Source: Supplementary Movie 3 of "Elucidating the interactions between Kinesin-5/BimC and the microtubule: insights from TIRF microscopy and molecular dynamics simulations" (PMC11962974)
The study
The authors combine in vitro TIRF microscopy of purified protein with molecular simulations to examine how BimC, a kinesin-5 motor from the fungus Aspergillus nidulans, interacts with microtubules at different salt (KCl) concentrations.

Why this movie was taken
It is the 0 mM KCl condition of the single-molecule assay; other movies use added KCl. There are no cells. The motor is BimC(Δ1-70)-GFP (green), lacking its first 70 residues, in buffer with 1 mM ATP. Taxol-stabilised, HiLyte 647-labelled microtubules (red) are fixed to the coverslip and polarity-marked: the plus end is brighter, the rest dim. Top: microtubule channel, arrowhead at the plus end of the microtubule of interest. Middle: BimC-GFP channel. Bottom: overlay. One frame per second for 5 min, with a min:sec clock at top left. Scale bar 5 µm.

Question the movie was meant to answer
Without added KCl, does BimC-GFP bind to the microtubule, and if so, does it move along it, and how?

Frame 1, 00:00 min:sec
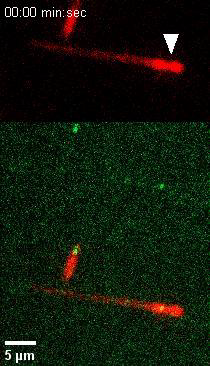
BimC is a kinesin-5, a family whose members typically form bipolar homotetramers with a pair of motor domains at each end. In mitotic spindles they crosslink antiparallel microtubules and use ATP hydrolysis to slide them apart. Many kinesin-5s walk toward plus ends, but several fungal members can move either way, with ionic strength influencing the direction. Here the system is pared down to BimC(Δ1-70)-GFP, ATP and taxol-stabilised tracks that neither grow nor shrink, so any displacement along them must come from the motor walking or diffusing. With no added KCl, charges are weakly screened, which should strengthen the attraction between the motor and the acidic tubulin surface, especially its C-terminal tails. The experiment asks whether that produces walking, diffusion or simply tight binding.

At time zero, BimC is already bound, but sparsely. One distinct GFP spot sits on the brightly labelled plus-end segment, roughly 3–4 µm short of the tip of the 24 µm microtubule, and a fainter one may lie on the dimmer lattice. The brightest BimC signal sits on a neighbouring microtubule, which runs out of view so that only one of its ends can be seen. The distinct spots coincide with microtubules rather than bare glass, which favours specific binding over nonspecific surface sticking. A single frame cannot reveal motion or direction, nor whether each spot is one tetramer or a small cluster.

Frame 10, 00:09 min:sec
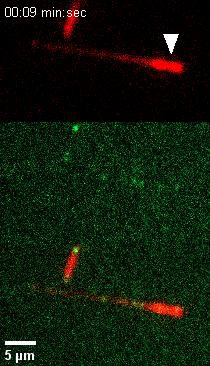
BimC is already walking toward the minus end. The motor on the plus-end segment holds until about 3 s, then sets off, about 1.5 µm along by 5 s and 3 µm by 9 s, roughly 0.5 µm/s. Its signal fades and smears as it goes, as expected of a motor moving during each exposure, but it advances in the same direction frame after frame, which diffusion would rarely do. The signal seen at its old site from 7–8 s is therefore probably a new motor binding.

Ahead of it on the dim lattice, another BimC signal appears by 4–6 s, so by 9 s two lie about 1 µm apart and can be confused. Farther along, a motor shifts about 1.4 µm minus-ward by 5–6 s and then holds almost still, showing that a track can carry a walker and a gripped motor together.

On the neighbour, the bright BimC signal near the edge of view barely moves, while weaker signal gained by 3 s lies at and just inward of the visible end.

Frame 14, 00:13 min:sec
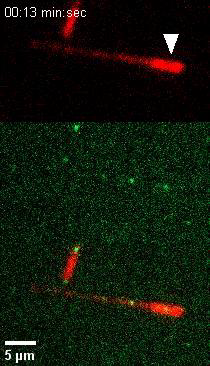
BimC keeps moving minus-ward from more than one starting point. On the dim lattice, the two signals nearest the plus-end segment close into one compact spot by 12–13 s, a further 1 µm or more toward the minus end. Either the walker caught a slower motor or one was lost; the brighter spot fits two motors together.

On the plus-end segment, a new motor is visible about 1 µm from the tip at 9–10 s and lies about 3 µm from it by 13 s. It approaches a motor already sitting a micrometre farther inward, so spread signal here reflects at least two motors rather than one sliding loosely. Landing near the tip and heading away from it is the behaviour expected of a minus-end-directed motor, although these few seconds alone do not settle it.

The motor gripped farther along the dim lattice does not move, which rules out drift of the track. On the neighbour, BimC at the visible end flickers, and the bright upper signal remains. A faint spot recurring on bare glass shows that some GFP signal is nonspecific.

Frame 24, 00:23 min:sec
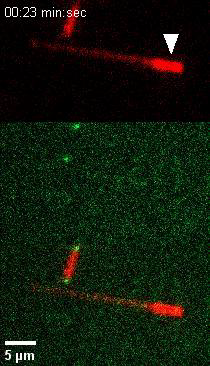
BimC is now clearly walking toward the minus end, with several motors on the track at once. The motor from the plus-end segment advances about 3.5 µm in 10 s (0.35 µm/s), leaves the bright segment and continues onto the dim lattice. The central motor pauses for about 3 s at 17–20 s, then goes on, about 4 µm in all. Both move the same way through successive frames, far better explained by ATP-driven walking than by diffusion. In other work the yeast kinesin-5 Cin8 makes similar minus-end runs of about 0.3 µm/s, but at high ionic strength (PMC8456603).

The motor gripped nearer the minus end holds until about 18 s and then also starts minus-ward, by about 1.5 µm at 23 s. Gripping is thus a pause from which a motor can restart. By 23 s these motors look faint and spread, but their tracks do not end.

On the neighbour, BimC at the visible end is lost by about 15 s and returns brightly at 22–23 s, consistent with rebinding. The bright signal near the edge of view creeps slowly away from that end.

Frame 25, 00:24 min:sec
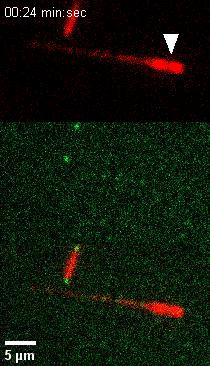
BimC's distribution barely changes over this second, but its walkers on the long microtubule are faint rather than gone. The motor that left the plus-end segment lies about 0.4 µm farther minus-ward than a second earlier, and weak signals remain at two or three sites along the dim lattice. Dim, smeared spots are what a one-second exposure gives when single motors move, so loss of a distinct spot need not mean unbinding.

On the neighbour, the signal that reappeared at the visible end persists into another frame, so it is a rebound or re-brightened motor rather than a noise spike. The brighter signal nearer the edge of view has crept about 0.7 µm away from that end since the start, only about 0.03 µm/s. It is roughly twice as bright as the walking spots, so it may hold several motors. In other work, clustering slows the yeast kinesin-5 Cin8 and can turn it toward the plus end (PMC8232732); whether that applies here is a guess, because this track carries no clear polarity mark.

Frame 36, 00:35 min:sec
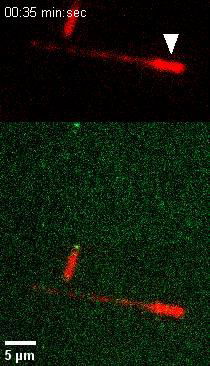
BimC's walker from the plus-end segment keeps going. On the dim lattice it is about 1.5 µm farther minus-ward by 28 s and about 3–4 µm farther by 35 s, roughly 0.35 µm/s. It is bright at 28 s and dim between 30 and 33 s, but the weak signals fall on the same line, so this is most simply one motor that has now covered about 8 µm since it was near the plus tip. Such distance in one direction is hard to reconcile with diffusion.

It runs toward another BimC signal, visible from about 31 s on the dim lattice ahead and roughly stationary, which makes the two hard to tell apart at 33–35 s. The two walkers ahead of it fade by 26–27 s, about 9–10 µm from the minus end, through unbinding or bleaching.

On the neighbour, BimC at the visible end is lost by 27 s, while the bright signal continues its slow creep in the opposite sense, toward the edge of view.

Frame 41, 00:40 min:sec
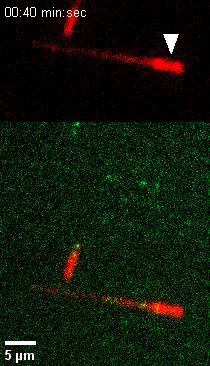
BimC is reloading onto the long microtubule while an earlier motor walks on. No distinct motor occupies the lattice just minus-side of the bright plus-end segment at 36 s, but a compact one is there at 37 s. It stays within about 0.3 µm until 40 s, so it has probably bound from solution and gripped firmly. Another motor, fainter and more spread, becomes visible near the segment's inner edge from 38 s and also makes no clear progress.

About 5 µm farther toward the minus end, the long-distance walker reaches the stationary motor ahead of it and by 40 s has emerged about 1 µm beyond it, leaving a signal behind. It has therefore probably passed a bound motor without being stopped. The smeared appearance here comes from two motors lying close together. Motors sharing one track and ATP supply thus behave differently, some gripping while others run.

On the neighbour, the bright signal is now close to the edge of view, about 1 µm from where it began, and a weaker signal about 1–1.5 µm inward may be a new arrival.

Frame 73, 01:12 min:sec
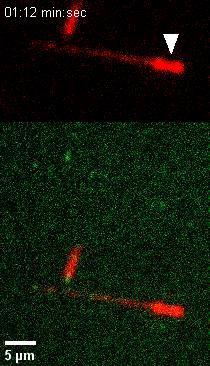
BimC completes the journey: on the polarity-marked microtubule the walker carries on to the minus end. It moves from about 12 µm short of that end at 0:40 to about 7 µm short at 0:51, meets a gripped motor near 5.5 µm, and faint signal continues beyond it until a clear spot covers the last micrometre and reaches the end at 1:10–1:12. At roughly 0.35 µm/s this is the same line the motor has followed since it was near the plus tip, some 22 µm in about a minute. Its identity is less secure while it passes the other motor, but walking from end to end fits best, and it explains why BimC now sits at the minus end.

Near the bright segment, two motors draw together by 0:42, smear, and leave a last signal at 0:45 about 1 µm inside it. One of them shifts about 1.5 µm plus-ward, but too briefly to distinguish walking from diffusion or exchange.

On the neighbour, an inner motor travels about 2.5 µm toward the end beside the long microtubule from 1:00 to 1:10, near 0.25 µm/s. Separate BimC already occupies that end.

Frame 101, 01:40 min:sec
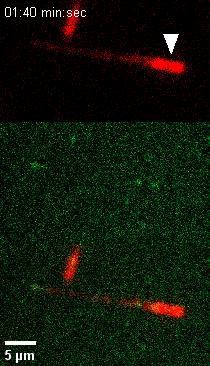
BimC now shows long-lived binding, with motors on the polarity-marked microtubule gripping or pausing rather than running. Two sit side by side around the inner edge of the plus-end segment by 1:26 and are still there at 1:40. The one on the bright segment stays within about 0.3 µm, whereas its partner on the dim lattice drifts only about 0.7 µm toward the minus end, roughly 0.05 µm/s, several times slower than the earlier runs. Weakly screened charge probably favours this tight hold, though inactive motors or exchange at the same sites would look similar.

At the minus end, BimC delivered by the earlier run persists, so a walker that reaches the end does not fall off at once. Its signal fluctuates and by 1:40 extends more than a micrometre inward, suggesting a second motor there.

On the neighbour, a motor pauses about 1 µm from the end beside the long microtubule, reaches it by 1:18 and holds until 1:26. An upper motor drifts slowly the same way and is lost by about 1:33. A new one enters near the edge of view at 1:29–1:30 and walks about 2 µm toward that end by 1:40, about 0.2 µm/s. The spot recurring on bare glass remains nonspecific.

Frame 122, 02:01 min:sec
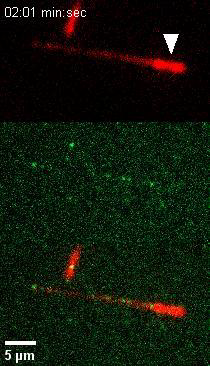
BimC walks repeatedly toward one end of the neighbouring microtubule. The motor that entered earlier moves from about 3 µm to within about 1 µm of the end beside the long microtubule by about 1:50–1:53. By 1:48 a second has appeared near the upper edge of the view, and it travels about 2.4 µm the same way by 2:01. Two successive passes at roughly 0.2 µm/s favour slow ATP-driven walking over unbiased diffusion. This track is unmarked, but the preference for one end suggests that it is the minus end.

On the long microtubule, the motor at the plus-end segment's inner edge stays within about 0.5 µm throughout, so tight holding coexists with movement. Its dim-lattice partner is lost by 1:44. BimC binds the middle of the lattice at about 1:52 and grips there, and by 2:01 further motors lie about 2–3 µm plus-ward of it.

At the minus end, the spread signal condenses into a compact spot by 1:47 and persists, further supporting retention there.

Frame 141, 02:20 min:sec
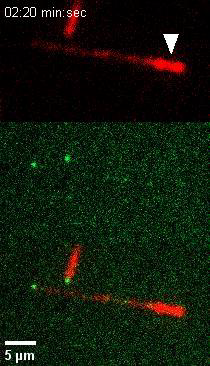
BimC walks past a gripped motor on the polarity-marked microtubule. A motor about 14–15 µm from the minus end at 2:01–2:04 moves minus-ward, merges at 2:06–2:08 with one held at about 12 µm, and emerges on its far side, reaching about 9 µm by 2:15 and 8 µm by 2:17 before fading. That is about 6 µm at roughly 0.4 µm/s. The held motor does not shift, so a bound BimC is no firm roadblock. Another walker becomes visible near 16 µm at 2:18 and starts the same way. The motor gripping the plus-end segment's inner edge dims at about 2:17 but remains. Minus-end BimC persists throughout.

On the neighbour, BimC completes a pause, run and end-hold sequence. The motor holds within about 0.2 µm from 2:01 to 2:07, then reaches the end beside the long microtubule by 2:14 and stays there to 2:20, about 0.3 µm/s. At 2:10–2:15 a second spot lags behind, so two motors were present. Repeated arrivals at the same end favour directed walking with retention where the lattice runs out; it is probably a minus end, but the track is unmarked.

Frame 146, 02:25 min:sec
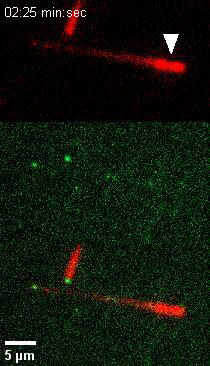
BimC gives clear frame-by-frame evidence of minus-end-directed walking on the polarity-marked microtubule. The motor on the dim lattice, about 4 µm minus-ward of the bright plus-end segment's inner edge at 2:20, advances steadily from frame to frame, covering about 1.8 µm by 2:25, or 0.3–0.4 µm/s. Small, same-direction steps favour ATP-driven walking over diffusion. By 2:25 it lies about 1 µm short of the motor gripped mid-lattice, so the two begin to overlap.

Another BimC holds within about 0.2 µm at the segment's inner edge, as it has for about a minute. It is dim, which fits bleaching of some of its fluorophores or partial turnover. Gripping and walking on one track suggest that motor state or local contacts decide which occurs.

BimC persists at the long microtubule's minus end and the neighbour's near end, further supporting end retention.

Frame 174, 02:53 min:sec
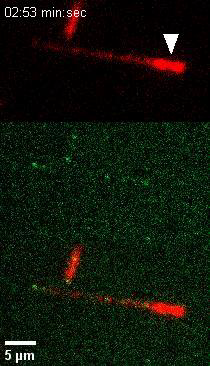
BimC keeps walking minus-ward and now delivers motors to both tracks' preferred ends. On the polarity-marked microtubule, the walker of 2:20 reaches the motor gripped mid-lattice at about 2:28, passes it and is about 2 µm beyond by 2:34 before fading, some 5.5 µm at 0.34 µm/s in all. The gripped motor remains at its site. A new motor on the bright plus-end segment at 2:35 creeps about 1 µm until 2:48, then speeds up and moves about 1.7 µm onto the dim lattice by 2:53, roughly 0.35 µm/s. Its position changes smoothly through each frame, so exchange is unlikely. A motor near the plus tip at 2:34 is gone by 2:39, so nothing suggests retention there.

At the minus end, a signal about 2 µm inward at 2:36 closes on the end by 2:42, a short, resolved delivery into the BimC held there.

On the neighbour, near-end BimC dims by 2:30. One motor shifts about 1.2 µm toward that end by 2:34, and another moves about 2.5 µm from 2:40 to 2:45, after which the end brightens. This fits delivery, though the last 1–2 µm are not tracked.

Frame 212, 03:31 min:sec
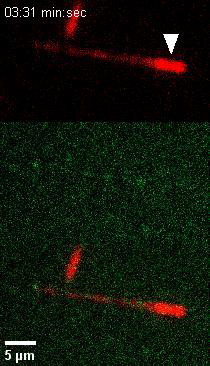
BimC combines walking with long gripping on the polarity-marked microtubule. The motor that left the bright segment continues about 3 µm farther minus-ward by about 3:05, pausing for a few seconds on the way, and stops where another motor is already bound, 14–15 µm from the minus end. Signal then holds there within about 0.3 µm for at least 20 s, and a motor about 12 µm from the minus end grips equally well. From 3:18 another run departs from near the first of these sites, passes the second and covers about 5 µm by 3:31, near 0.4 µm/s. BimC also binds just minus-side of the bright segment from about 3:14 and stays.

Minus-end BimC is bright at 2:59 but nearly gone from 3:04, while the mid-lattice motors remain visible. The end signal is therefore lost locally, through detachment or bleaching, and a return at 3:30 suggests rebinding or arrival. Minus-end retention is thus reversible.

On the neighbour, the near end is empty at 2:56, but motors approach it and arrive by 3:02 and again by about 3:10; the second is held to 3:31. General GFP dimming, from bleaching or focus, makes further unbinding hard to judge.

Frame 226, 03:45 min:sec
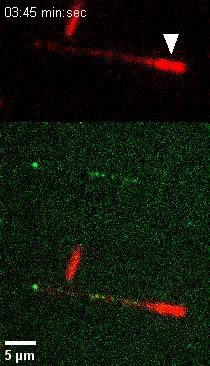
BimC walks minus-ward from two places on the polarity-marked microtubule and refills its minus end. The motor just minus-side of the bright segment creeps about 0.8 µm from 3:31 to 3:36 and moves faster by 3:38 to a site where another motor was already bound, then stops. A second run starts about 14 µm from the minus end at 3:34, reaches the 12 µm site at 3:38–3:40 and is about 10 µm from the end by 3:43, roughly 0.4 µm/s. Pause-and-run behaviour fits intermittent walking.

By 3:45 both lattice signals are drawn out 2 µm or so along the track. At least two motors lie in each cluster, so spreading here reflects motors passing and accumulating more than one motor sliding.

At the minus end, BimC fades by 3:36; a signal about 1.7 µm inward at 3:41 reaches the end by 3:43, and the spot then brightens sharply, a short, resolved delivery. Fainter signal suggests that this motor came from several micrometres farther back, but it is close to the noise. Sharper signal now implies that focus contributed to the earlier dimming.

On the neighbour, near-end BimC is lost by 3:40.

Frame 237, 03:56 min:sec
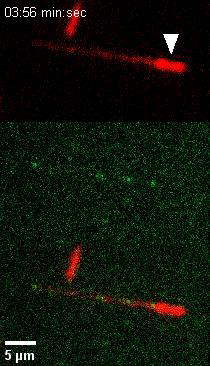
BimC motors separate from the crowded lattice sites, some walking and some gripping. On the polarity-marked microtubule, the leading motor goes on about 1.5 µm minus-ward by 3:48 before its signal falls close to background. The one behind it walks about 2 µm from 3:47 to 3:52 and then grips about 11 µm from the minus end. So the motor found there from 3:52 arrived along the lattice rather than binding afresh. From about 3:50, BimC about 4.5 µm plus-ward of it holds within about 0.5 µm.

BimC also sits at the plus tip from 3:51 to 3:55 and is gone by 3:56, so brief plus-tip dwelling occurs. The spot now at the bright segment's inner edge lies about 5 µm away, too far for a run in that time, and is probably a new binding event.

Minus-end BimC stays bright to 3:49, then weakens, through partial unbinding or bleaching. On the neighbour, a BimC spot appears at 3:47 and is gone by about 3:51, a brief visit without tracked movement.

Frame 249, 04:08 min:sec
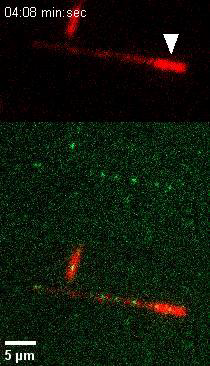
BimC makes another well-resolved minus-end-directed run on the polarity-marked microtubule. The motor at the bright segment's inner edge moves steadily onto the dim lattice, about 3.1 µm in 12 s, or 0.26 µm/s. It advances the same way at every two-second sample, which is much better explained by ATP-driven walking than by diffusion.

About 4 µm ahead, another motor holds within roughly 0.3 µm until 4:06, so drift of the whole track is ruled out. At 4:07 signal stretches about 2 µm minus-ward from that site, and at 4:08 a spot lies at the far end of the stretch. The held motor has probably set off as the walker drew near, although exchange could look the same. The walker itself is the bright spot just short of the vacated site.

On the bright segment, BimC shifts about 2 µm minus-ward from 4:00 to 4:08, mostly in one early jump, so exchange is possible; another motor binds the inner edge at 4:05. At the minus end, signal about 1.3 µm inward at 4:04–4:06 closes on the end by 4:09, a short-range delivery.

On the neighbour, a motor appears at 4:04 and moves about 1.8 µm toward the near end by 4:08, repeating that track's preferred direction at about 0.45 µm/s.

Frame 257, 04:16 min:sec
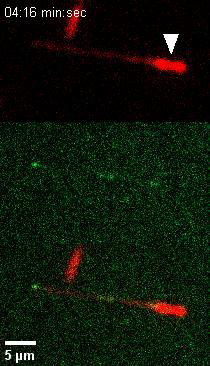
BimC's run from the bright segment pauses on the polarity-marked microtubule. From 4:09 its signal dims and stays within about 0.5 µm, beside the site the gripped motor had occupied, until 4:15–4:16, when it is nearly lost. The walker has probably stalled there, then detached or bleached.

Elsewhere on this track, BimC mostly grips. A motor at the bright segment's inner edge stays within about 0.5 µm, brightening at 4:13, probably through another motor arriving. One mid-lattice motor holds about 11 µm from the minus end while fainter signal shifts over the 2 µm plus-ward of it, which fits arrivals, local diffusion or exchange. Minus-end BimC is compact from 4:09 and persists.

On the neighbour, BimC keeps heading for the near end, about 2 µm in 7 s (0.3 µm/s). The signal splits in two at 4:12–4:13, so the leading spot may be a second motor. It reaches the end by 4:15 and is gone a second later, so end retention there can be very brief.

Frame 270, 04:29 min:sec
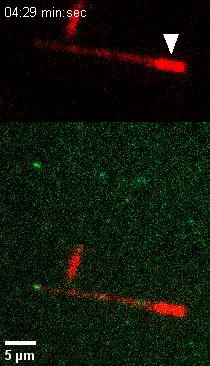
BimC resumes minus-end-directed movement on the polarity-marked microtubule. The motor at the bright segment's inner edge advances onto the dim lattice, about 2 µm by 4:27 (roughly 0.2 µm/s), creeping at first and moving faster after 4:22. Its signal makes little further progress by 4:29. A mid-lattice motor walks about 2.7 µm from 4:17 to 4:27 (0.27 µm/s), passing one gripped 11 µm from the minus end and leaving that motor in place; it is then too faint to follow. The spot on bare glass barely shifts, so drift cannot explain these displacements. Their steady direction favours ATP-driven walking with pauses.

At the minus end, BimC persists while a second, weaker signal lies about 1–1.4 µm inward from 4:20 to 4:25. By 4:27 the two form one brighter, elongated spot that is more compact at 4:29, suggesting local delivery and capture.

On the neighbour, a motor enters at the edge of view by 4:23 and creeps toward the near end, which stays empty of distinct BimC.

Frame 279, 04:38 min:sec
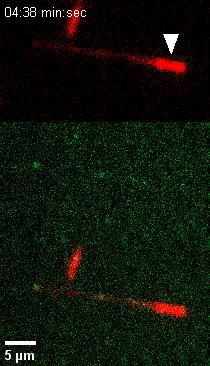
BimC's minus-directed advance on the polarity-marked microtubule slows almost to a halt, then resumes. The motor about 1.5–2 µm minus-ward of the bright segment tightens by 4:30 and creeps only about 0.6 µm by 4:37, less than 0.1 µm/s. At 4:38 its signal has moved nearly a micrometre farther, with fainter signal left behind. A switch between a firm hold and walking explains this better than unbinding, although exchange is possible in the last second. Mid-lattice BimC is faint for much of the interval, then stands out at 4:37–4:38 within about 0.3 µm of its 4:29 position, which fits rebinding at a favoured site or flicker of one gripped motor.

Minus-end BimC is still present but dims from about 4:32, probably through partial detachment or bleaching, with no resolved delivery.

On the neighbour, the faint motor that entered from the edge of view continues about 1.5 µm toward the near end from 4:29 to 4:38. At roughly 0.2 µm/s this matches earlier passes, and its position changes smoothly, though the signal is weak.

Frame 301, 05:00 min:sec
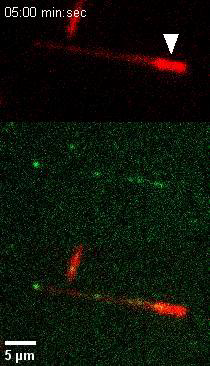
BimC ends the movie loading onto the polarity-marked microtubule and walking toward its minus end in several successive runs. The motor that resumed at 4:38 continues from about 16 to 14 µm from the minus end by 4:47–4:51 and 13 µm by 4:55, about 0.2–0.25 µm/s. Behind it, a motor at the bright segment's inner edge at 4:42 joins one already held about 2 µm minus-ward, and by 4:53 their signal is 1–1.5 µm farther along. Another follows from 4:52. The speeds match earlier runs, and motors in single file can be mistaken for one jumping. By 5:00 fresh BimC sits at the segment's inner edge, and mid-lattice signal recurs within about a micrometre of its 4:38 site, supporting a favoured binding or pausing spot.

At the minus end, a weak signal 2.6 µm inward at 4:51 closes on the end by 4:55, another short delivery, and the end spot stays bright. On the neighbour, near-end BimC is seen only from 4:49 to 4:55, while another motor walks about 1.8 µm toward that end from 4:51 to 5:00.

Overall, without added KCl, BimC binds, grips and walks processively toward the minus end, with pauses, and can be held on arrival.

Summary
BimC motors bind the tracks from solution, grip, and walk toward the minus end in long runs broken by pauses. The tracks are stabilised and fixed to the glass, so motors alone produce the movement. Weak charge screening probably strengthens the hold on acidic tubulin.

One motor leaves the plus-end segment at 0:03 and covers about 10 µm by 0:27. Another, first seen near the plus tip at 0:10, can be followed along most of the track and reaches the minus end at 1:12, about 22 µm at 0.35 µm/s. Further runs follow (2:01–2:17, 2:18–2:34, 2:35–3:05, 3:18–3:31, 3:56–4:08, 4:16–4:55), while motors between them grip for 10–50 s or more. Walkers pass gripped motors, as at 2:06–2:17. BimC stays at the minus end from 1:12, is nearly lost at 3:04, and builds up again after arrivals at 3:43 and later.

On the unmarked neighbour, motors repeatedly walk toward the end beside the long microtubule (1:00–1:10, 1:29–2:14, 4:04–4:15) and are held there for anything from a second to about 40 s.

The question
Yes, BimC-GFP binds without added KCl, and it moves, mainly toward the dim minus end, at roughly 0.2–0.45 µm/s between pauses. The best evidence is the run from 0:10 to 1:12 and the frame-by-frame walks at 0:03–0:27, 2:18–2:34 and 3:56–4:08. Other motors stay still meanwhile, so the track is not drifting.

No sustained plus-directed run is seen on the marked microtubule; one plus-ward shift of about 1.5 µm at 0:40–0:42 is too brief to classify. Diffusion may add to the smeared spots, but motors passing one another explain many of them. Exchange and bleaching limit tracking, so individual identities are less certain where motors overlap. In the study's companion movie at 50 mM KCl the microtubule is not decorated by BimC-GFP, so this motor's binding is very salt-sensitive.

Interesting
This minus-end walking occurs at the lowest salt, whereas the yeast kinesin-5 Cin8 walks toward minus ends at high ionic strength, at about 0.3 µm/s (PMC8456603), and can change direction when conditions change (PMC8232732). BimC's direction may therefore not depend on salt in the same way, but this truncated motor barely binds with added salt. I am confident of the contrast, not of its cause. Full-length BimC over a range of salt would test it.

Minus-end BimC is fed by arriving walkers, and Cin8 also clusters at minus ends (PMC8456603). I am confident of delivery and retention, less so that delivery is the only source. Photobleaching the end alone, or counting bleaching steps, would separate delivery from direct binding.

A spot about twice as bright as the walkers creeps about 1 µm the opposite way on the neighbour (0:00–0:40, about 0.03 µm/s). Clustering slows Cin8 and can turn it plus-ward (PMC8232732), so this could be a cluster doing the same. Confidence is low: there is one case, on an unmarked track. Tracking speed and direction against spot brightness on polarity-marked tracks would test it.

